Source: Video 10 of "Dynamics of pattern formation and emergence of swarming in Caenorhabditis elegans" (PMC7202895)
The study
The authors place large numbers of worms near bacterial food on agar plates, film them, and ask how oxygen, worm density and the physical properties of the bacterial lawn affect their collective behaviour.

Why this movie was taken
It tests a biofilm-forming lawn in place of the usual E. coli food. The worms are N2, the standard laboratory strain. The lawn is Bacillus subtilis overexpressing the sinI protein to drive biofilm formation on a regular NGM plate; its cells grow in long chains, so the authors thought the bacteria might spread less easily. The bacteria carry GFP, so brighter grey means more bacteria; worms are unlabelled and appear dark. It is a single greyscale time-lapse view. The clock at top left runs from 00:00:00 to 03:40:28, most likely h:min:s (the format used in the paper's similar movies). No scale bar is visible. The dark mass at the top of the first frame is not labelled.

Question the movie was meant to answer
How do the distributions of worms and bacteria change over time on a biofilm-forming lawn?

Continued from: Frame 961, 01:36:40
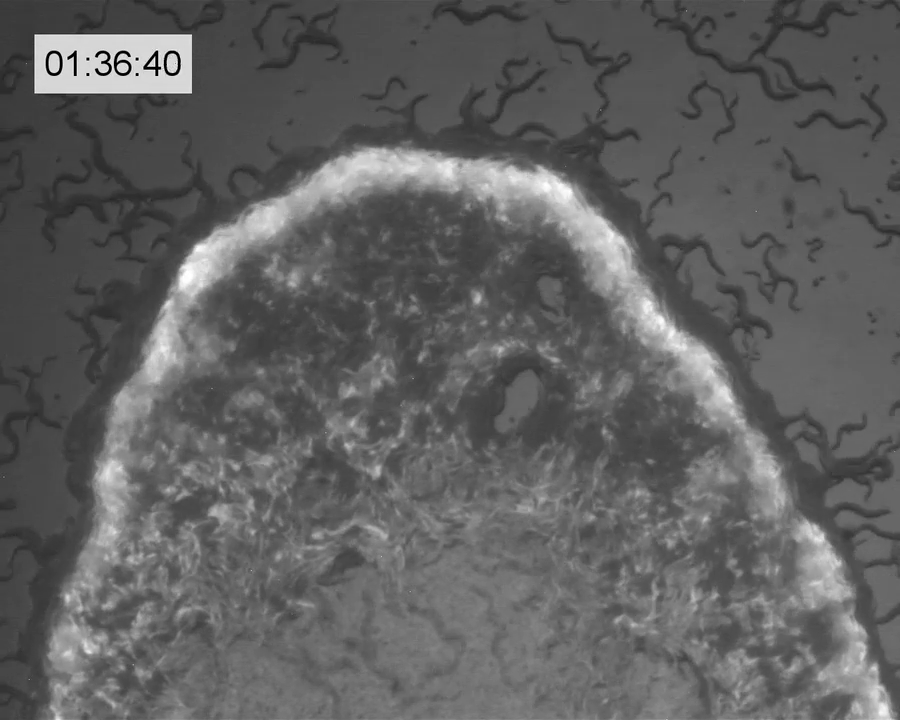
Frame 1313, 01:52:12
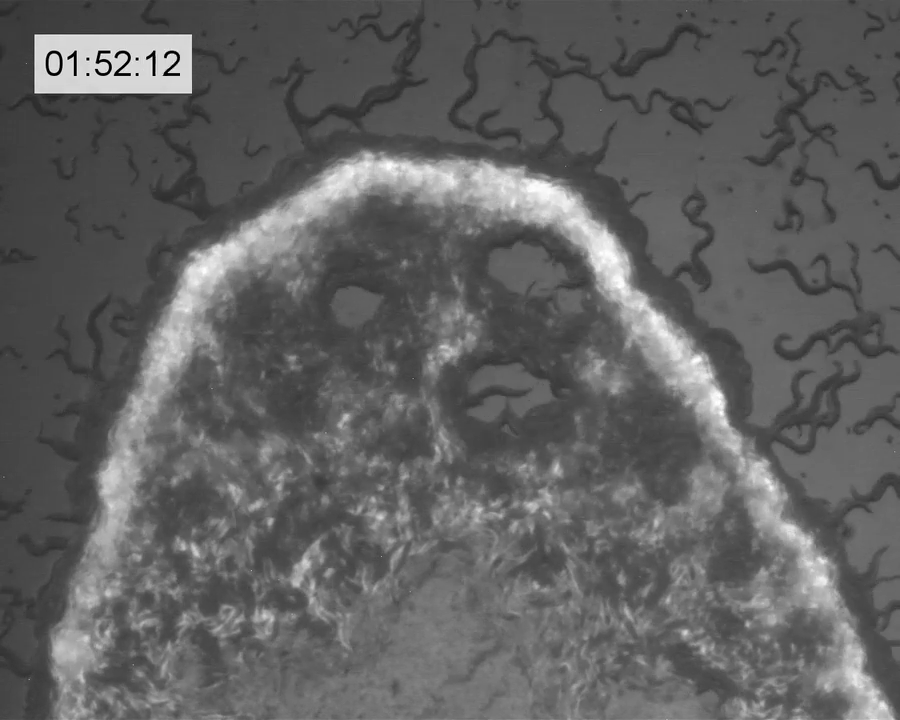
The worms have formed a continuous living sheet where the lawn used to be, and that sheet is now opening onto cleared agar. Single dark worms cross the openings just as they cross the agar outside, and packed bodies frame them, so I now drop the lawn-remnant alternative for the enclosed oval.

The opening near the rim grew several-fold by 01:47, then worms bridged part of it by 01:52. The larger cavity was repeatedly crossed and subdivided while widening. A third opened on the other flank by about 01:46, shrank almost shut around 01:49, then reopened and rounded to about half a body length by 01:52. Smaller gaps came and went within minutes, faster than bacteria could regrow, so the worms themselves open and close them. Once bacteria are removed, cohesion through shared water films probably draws worms together and tears the sheet, somewhat like dewetting; crawling reseals it.

The smooth lawn shrank further behind a ragged front. The GFP-rich rim persists nearly in place, so bacteria are still retained there despite the loss inside, though how much was eaten rather than moved remains unknown.

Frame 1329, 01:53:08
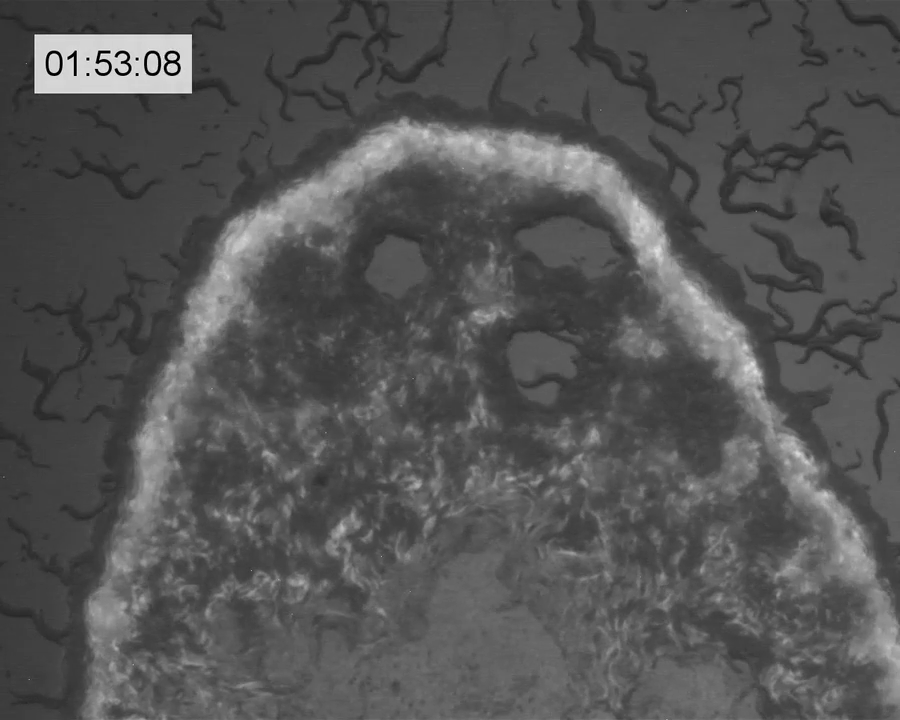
The worms keep remodelling their sheet while the bacteria they hold barely move. In under a minute, the central opening loses the worm stretched across it, becomes wider than tall with one animal curled at its margin, then ends narrower and taller with another worm, or the same one, crossing it. Beside the rim, bodies subdivide the opening; by 01:53:08 its main part is clear again, while worms have largely filled its lower pocket. The opening on the other flank has widened and become rounder, as expected if shared water films put its edge under tension, although worms leaving the margin could do the same.

The bright GFP patch between the openings, the hooked strands deeper in and the rim keep their arrangement. Worms therefore exchange places faster than they transport bacteria, probably because matrix and packed neighbours hold the chains. The smooth lawn shows no clear further retreat, and the overall GFP dimming accompanies refocusing, so it does not show consumption.

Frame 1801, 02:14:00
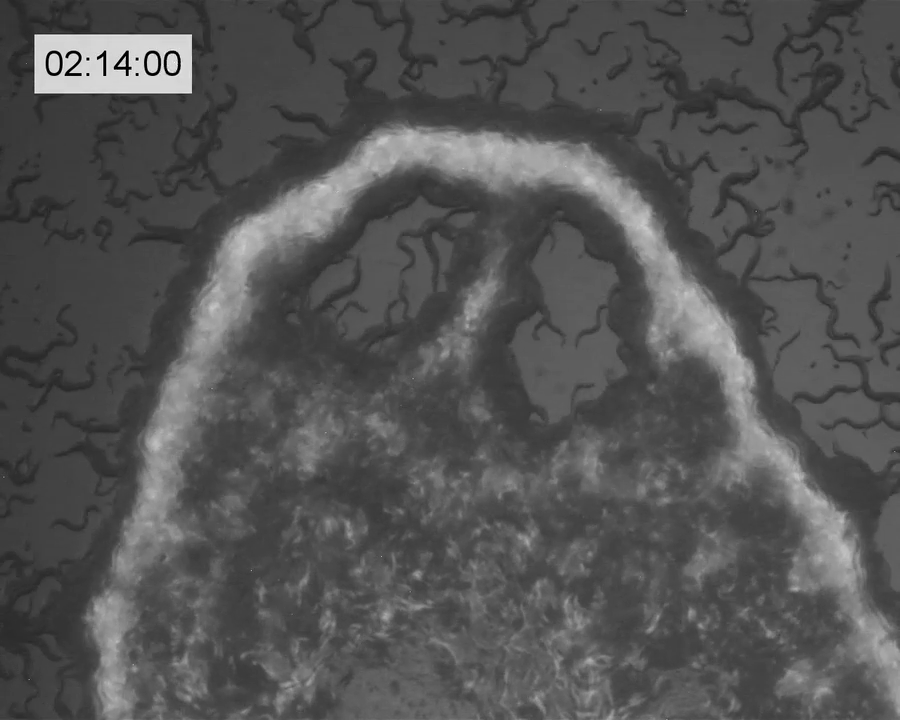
The worms are turning the depleted sheet into thick strands around bacteria, with cleared agar between them. The two neighbouring openings broke through to each other by about 02:03, worms briefly crossed the merged gap, and by 02:14 it was largely clear; the opening on the other flank roughly tripled in width. The bridge that failed carried little GFP, whereas the GFP-containing one narrowed but survived. Worms probably abandon exhausted regions and linger where food remains, while matrix may strengthen that bridge; water-film tension could pull the rest apart.

A separate GFP patch shifted about half a body length toward the rim and joined it, so my note that bacteria barely move holds only for seconds, not tens of minutes. This supports worms gathering bacteria into the rim, which looks smoother, with worm bands thickening outside it. The smooth lawn has shrunk to a small visible remnant, its front retreating more than a body length, though the share eaten remains unknown.

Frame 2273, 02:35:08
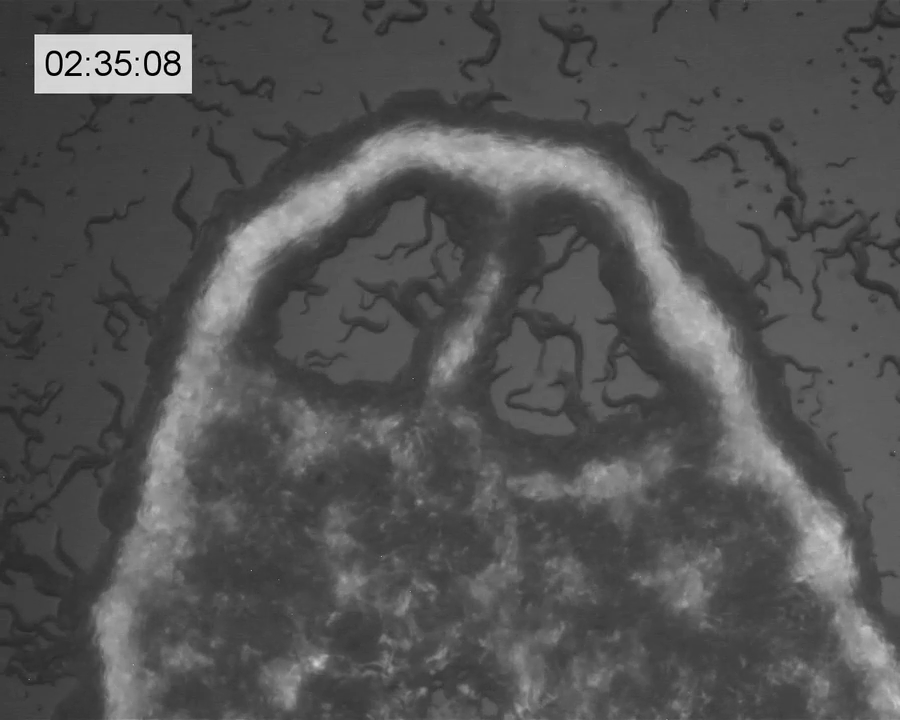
The worms are breaking up the last smooth lawn in view and turning the remaining bacteria into separate clumps and cords. The lawn shrinks to a small mottled patch bordered by dark worms by about 02:33 and is nearly gone by 02:35. Beside it, small openings form in the depleted interior from about 02:20; one grows to roughly a third of a body length and reseals by 02:28, so tearing begins even there but does not yet last. Fine, wavy GFP strands give way to coarser patches with dark spaces between them. Feeding on thin areas while gathering and squeezing matrix-bound chains elsewhere probably produces this; dim GFP beneath packed worms could exaggerate the loss.

Around the large openings, the worms begin to recreate the rim's layering: agar, worms, then concentrated bacteria. A GFP band consolidates behind the inner edge of one opening, supporting gathering by worms over leftover original edge.

Both openings push their inner edges deeper, by about a quarter and a half body length, and one widens by half while worms cross them. The bridge between them persists, but its GFP core becomes compact and nearly isolated at both ends. This weakens matrix as its main support and favours the worms and their water film. The outer rim barely moves.

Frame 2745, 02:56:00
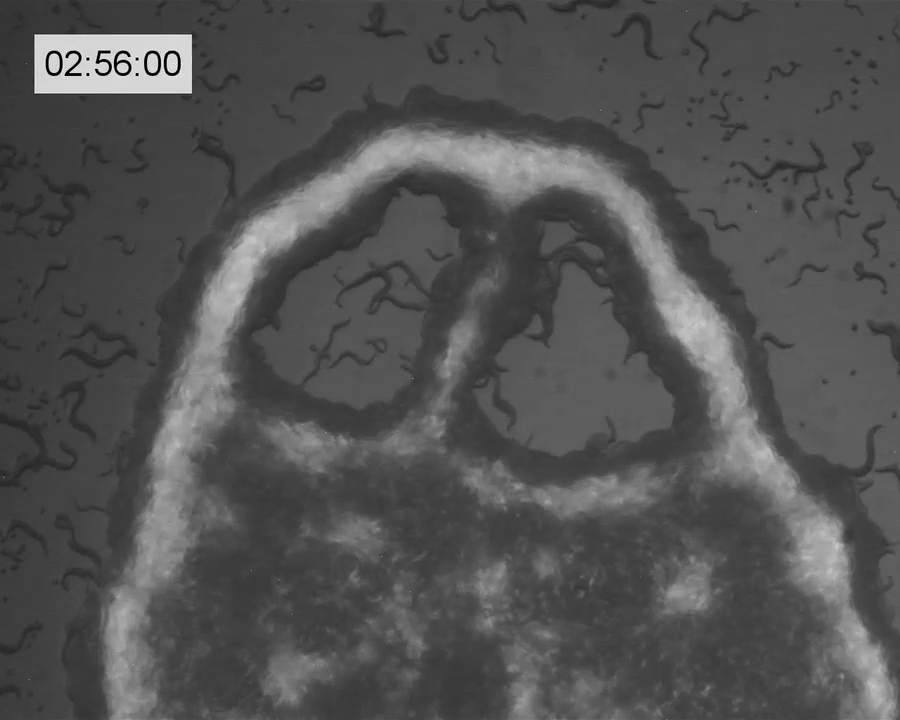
The worms are sorting the remaining bacteria into a connected framework around the cleared agar, repeating the rim's worm-then-bacteria layering behind both openings. GFP that was patchy there at 02:35 becomes two smoother bands, joined to the rim's flanks and meeting near the foot of the bridge. Deeper in, diffuse GFP fades while a few patches persist in place, one becoming more compact. There, where the last smooth lawn had stood, a gap about half a body length long opens at about 02:40, comes and goes, and is closed by 02:52: depleted ground can open, but packed worms still reseal it. Worms probably graze the thin areas and gather matrix-bound chains along margins, but covering by packed bodies could still exaggerate the loss.

Both openings move their inner edges about a quarter body length farther into the sheet. Worms fill parts of them and clear again within minutes, as a branching string does around 02:52, so traffic is much faster than the edge's advance.

The bridge's GFP core dims and thins, yet its inner end rejoins the bands. I therefore treated it too much as an isolated remnant; worms could be drawing bacteria into it. The rim persists, with one flank edging slightly inward, consistent with slow gathering or grazing.

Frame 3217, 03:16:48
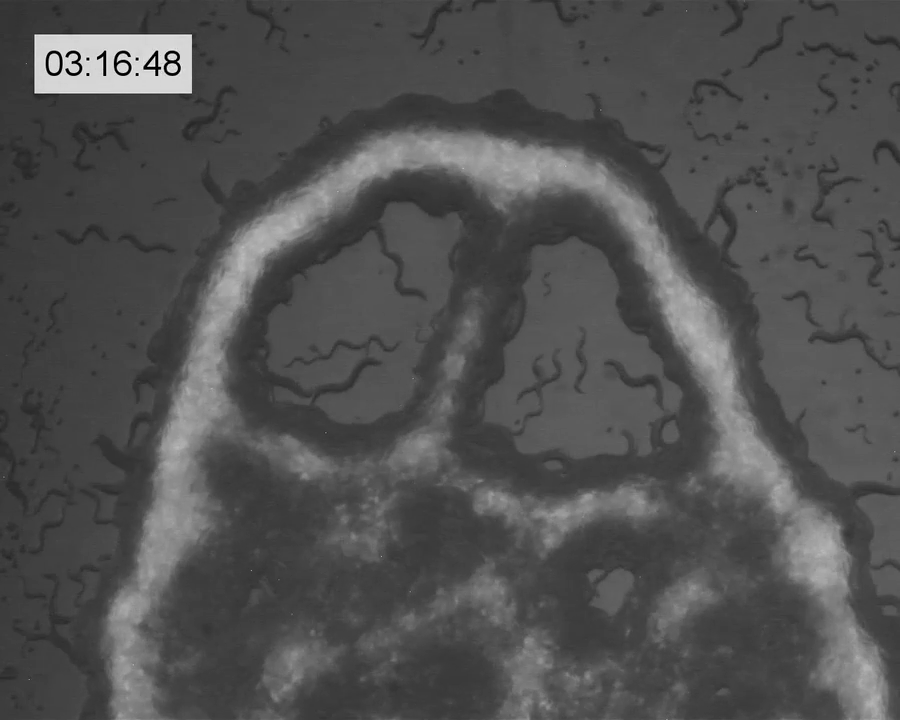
The worms are tearing openings in the depleted interior that now begin to last, which supports the earlier sequence of bacterial loss first and opening second. Fine GFP speckle there fades into broad dark worm-filled zones between coarser bands. Small gaps appear within those GFP-poor zones: one near the bridge's foot at about 03:06 reseals within minutes, others flicker deeper in and near one flank of the rim, and another, first a slit at about 03:08 and divided at 03:10, becomes a rounded hole over half a body length wide by 03:13, then partly refills. Worms probably pull together through shared water films once little matrix-bound food holds them in place. GFP beside this hole forms a crescent behind its dark worm layer, repeating the rim's layering, although the nearby patch predates the hole.

The two large openings only creep inward, by under a quarter body length, and their worm layer thickens beneath the rim, so worms probably redistribute around them. The bands behind them have become mottled and partly broken, so the smoothing I described at 02:56 did not last. The bridge survives although its GFP core is dimmer, again favouring support by worms over matrix.

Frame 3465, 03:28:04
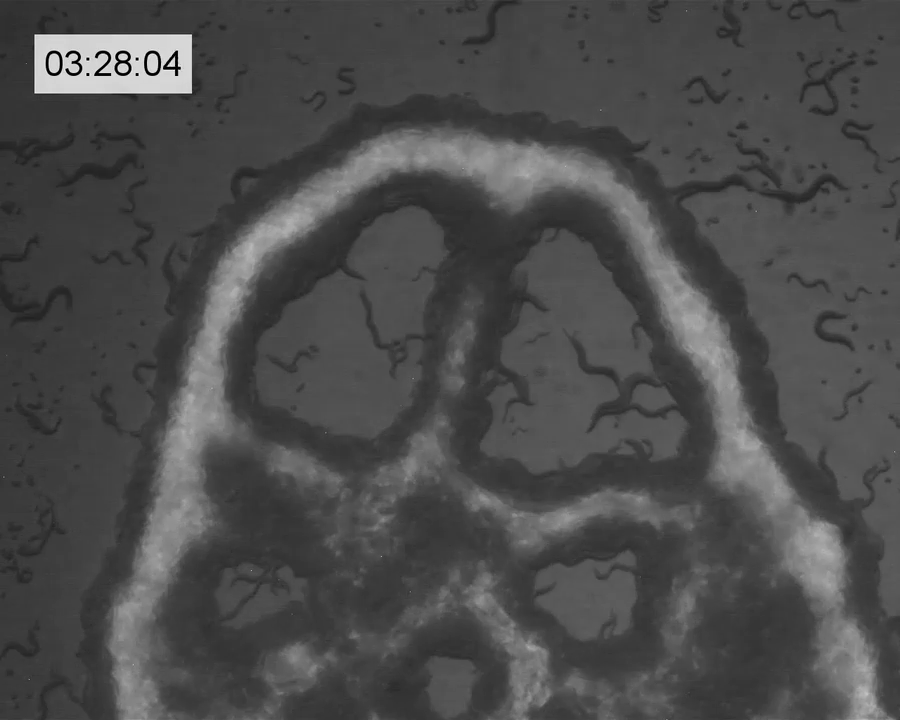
The worms are converting the last depleted interior into a network of holes and food-lined cords. Three interior openings now persist, each in a zone that had already lost most of its GFP, which strengthens the sequence of bacterial loss before tearing. The hole that was partly refilled roughly doubles in width by about 03:24, then hardly widens. Another grows from a tiny gap to nearly a body length across, and a third becomes clear by about 03:22.

Worms probably pull back quickly through shared water films where little food holds them, then slow where they meet bacteria-rich margins. Animals simply leaving for those margins could look similar.

Between the new hole and the large opening, GFP that was mottled becomes a smoother, narrower cord flanked by worms on both sides. The breakup I noted at 03:16 was therefore temporary. This resembles the older bridge, whose fading core suggests that such cords are later grazed down. The outer rim and large openings barely change.

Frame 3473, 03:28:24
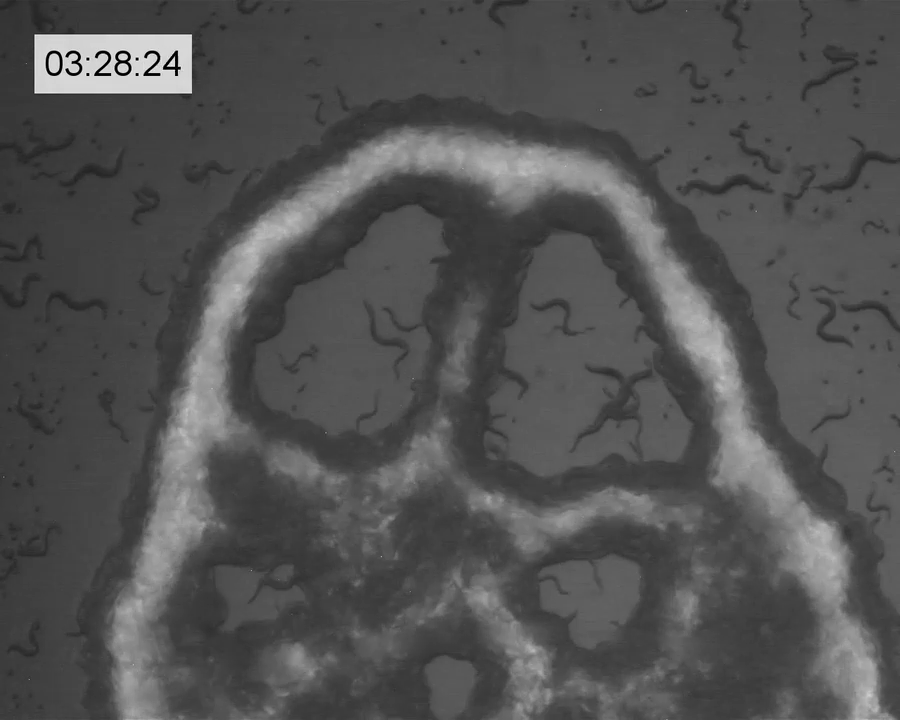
The worms keep exchanging places along a framework that holds still: in 20 seconds the GFP cords and rim keep their arrangement, and no bacterial gathering or loss is detectable.

In the larger opening beside the bridge, worms that formed a branching string joined to the rim-side margin regroup into a crossed cluster of several bodies on cleared agar, with at least one arm still reaching that margin. Outside the rim, a string of worms that touched the crowd has separated from it. Shared water films probably join animals that meet, but undulation readily breaks these small contacts, so such strings need not become lasting bridges. The packed margins persist, probably because many neighbours and nearby food retain worms there.

The youngest holes change outline without clear net growth: one gains a small lower pocket, another becomes notched, and worms crossing the third shift. This fits individual bodies moving in and out of their edges, rather than further tearing.

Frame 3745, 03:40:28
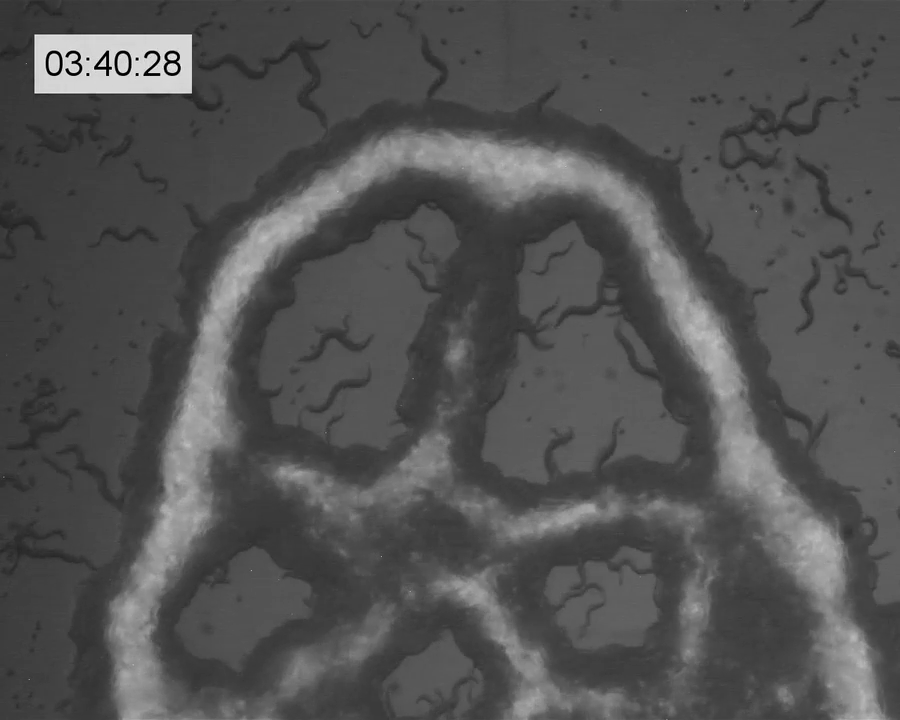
The worms are finishing the lawn's conversion into a food-lined network. Two of the youngest holes widen, one to about one and a half body lengths and the other to nearly twice its earlier width, so tearing had only paused in the 20 seconds before 03:28:24. The third hardly grows, consistent with bacteria-rich margins slowing retreat.

Between the two growing holes, scattered GFP patches become a continuous cord by about 03:36; another sharpens on the third hole's far side. Worms opening neighbouring holes probably squeeze and gather matrix-bound chains between them, while grazing removes diffuse remnants.

The bridge's GFP core separates from its base around 03:34, then reconnects only thinly, yet the bridge keeps its width of about one body length, with worms occupying what the bacteria lose. Animals therefore remain where little food is visible, probably held by shared water films or low oxygen.

By the end, single worms cross cleared agar while most crowd around a largely stable rim and remaining cords. The biofilm may have delayed the spreading of food but did not prevent its redistribution; the share eaten remains unknown.

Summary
N2 worms find, enter and rework a cohesive bacterial food source, while contact and shared water films probably hold them together. Single worms slid slowly into the smooth *B. subtilis* lawn from about 00:05; the crowd reached it by about 00:07 and lined its edge by 00:10. Bodies were clearly extending into the biofilm by 00:12. By 01:15 a broad belt behind the edge had lost GFP, while bacteria were concentrated in a bright rim under a sheath of worms. This disturbance front moved inward, and the last smooth lawn in view was nearly gone by 02:35. Depleted regions opened onto agar from about 01:31; two openings merged for good between about 02:00 and 02:03. Small interior holes opened and resealed from about 02:20, and persisted by 03:28. The remaining bacteria coarsened into clumps, then cords flanked by worms. By 03:40 the lawn was a network of holes and food-lined strands. Individual worms moved within seconds, whereas the bacterial framework changed over minutes. Feeding, dragging and squeezing of matrix-bound chains probably all contributed, but ingestion was never visible.

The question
The movie answers this partly. The sequence is clear: an intact lawn (00:00:00), worms at its edge (00:10:16), a depleted belt behind a GFP-rich rim (01:15:48), openings and clumps (02:35:08), then a network with most worms beside the remaining bacteria (03:40:28). Bacteria therefore became patchier and stayed bound in rim and cords, rather than visibly spreading across the agar. The rim hardly faded after 01:53 and crept inward only about a quarter body length. Worms followed this pattern, although some remained dispersed outside.

In the same study's N2 movie on a GFP lawn not described as biofilm-forming (Video 2), the whole visible lawn is mottled by 00:18 and drawn into worm-lined strands by 00:46; a broad band of worms then crosses it, GFP is gone from view by about 02:02 and the worms disperse. The biofilm fits a slower process that holds bacteria in place, but lawn thickness and worm number may differ, so the comparison cannot prove the cause. This movie also cannot measure how much was eaten rather than moved: exposure, field and magnification changed early, and packed worms mask GFP.

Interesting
1. Worms repeatedly surround concentrated bacteria at the outer rim, openings and cords. They may gather food and thereby retain themselves. In the same study, a single worm on a PA14 biofilm could concentrate bacteria at the edge but not in the centre, which supports gathering at margins. I am fairly confident of the layering, less of its cause: GFP maturation needs oxygen, so better-aerated margins could shine brighter. Test with bacterial counts, an oxygen-independent label and feeding-defective worms.

2. Interior holes open where GFP has already faded, often reseal at first, and later widen quickly before slowing near bacteria-rich margins; one that closed by 02:52 reopened at the same place by 03:22. Food loss may release a worm sheet to retract by capillarity, somewhat like dewetting. Behaviour alone could also contribute: in simulations of aggregating worms, local food depletion is enough to make clusters disperse and re-form on nearby food (PMC6522220). I am confident of the order, moderately of the mechanism. Test by adding surfactant, changing humidity, using matrix-deficient bacteria and tracking whether worms pull back together or leave singly.

3. Small oval bodies become somewhat more numerous on the surrounding agar, from about 26 at 01:27 to 33–39 after 02:56 in one patch. They may be eggs laid away from the crowded food, but I am unsure: they look about a tenth of an adult long, rather large for eggs unless blurred, and debris or bacterial clumps are possible. Test with higher magnification, hatching and egg-laying mutants.

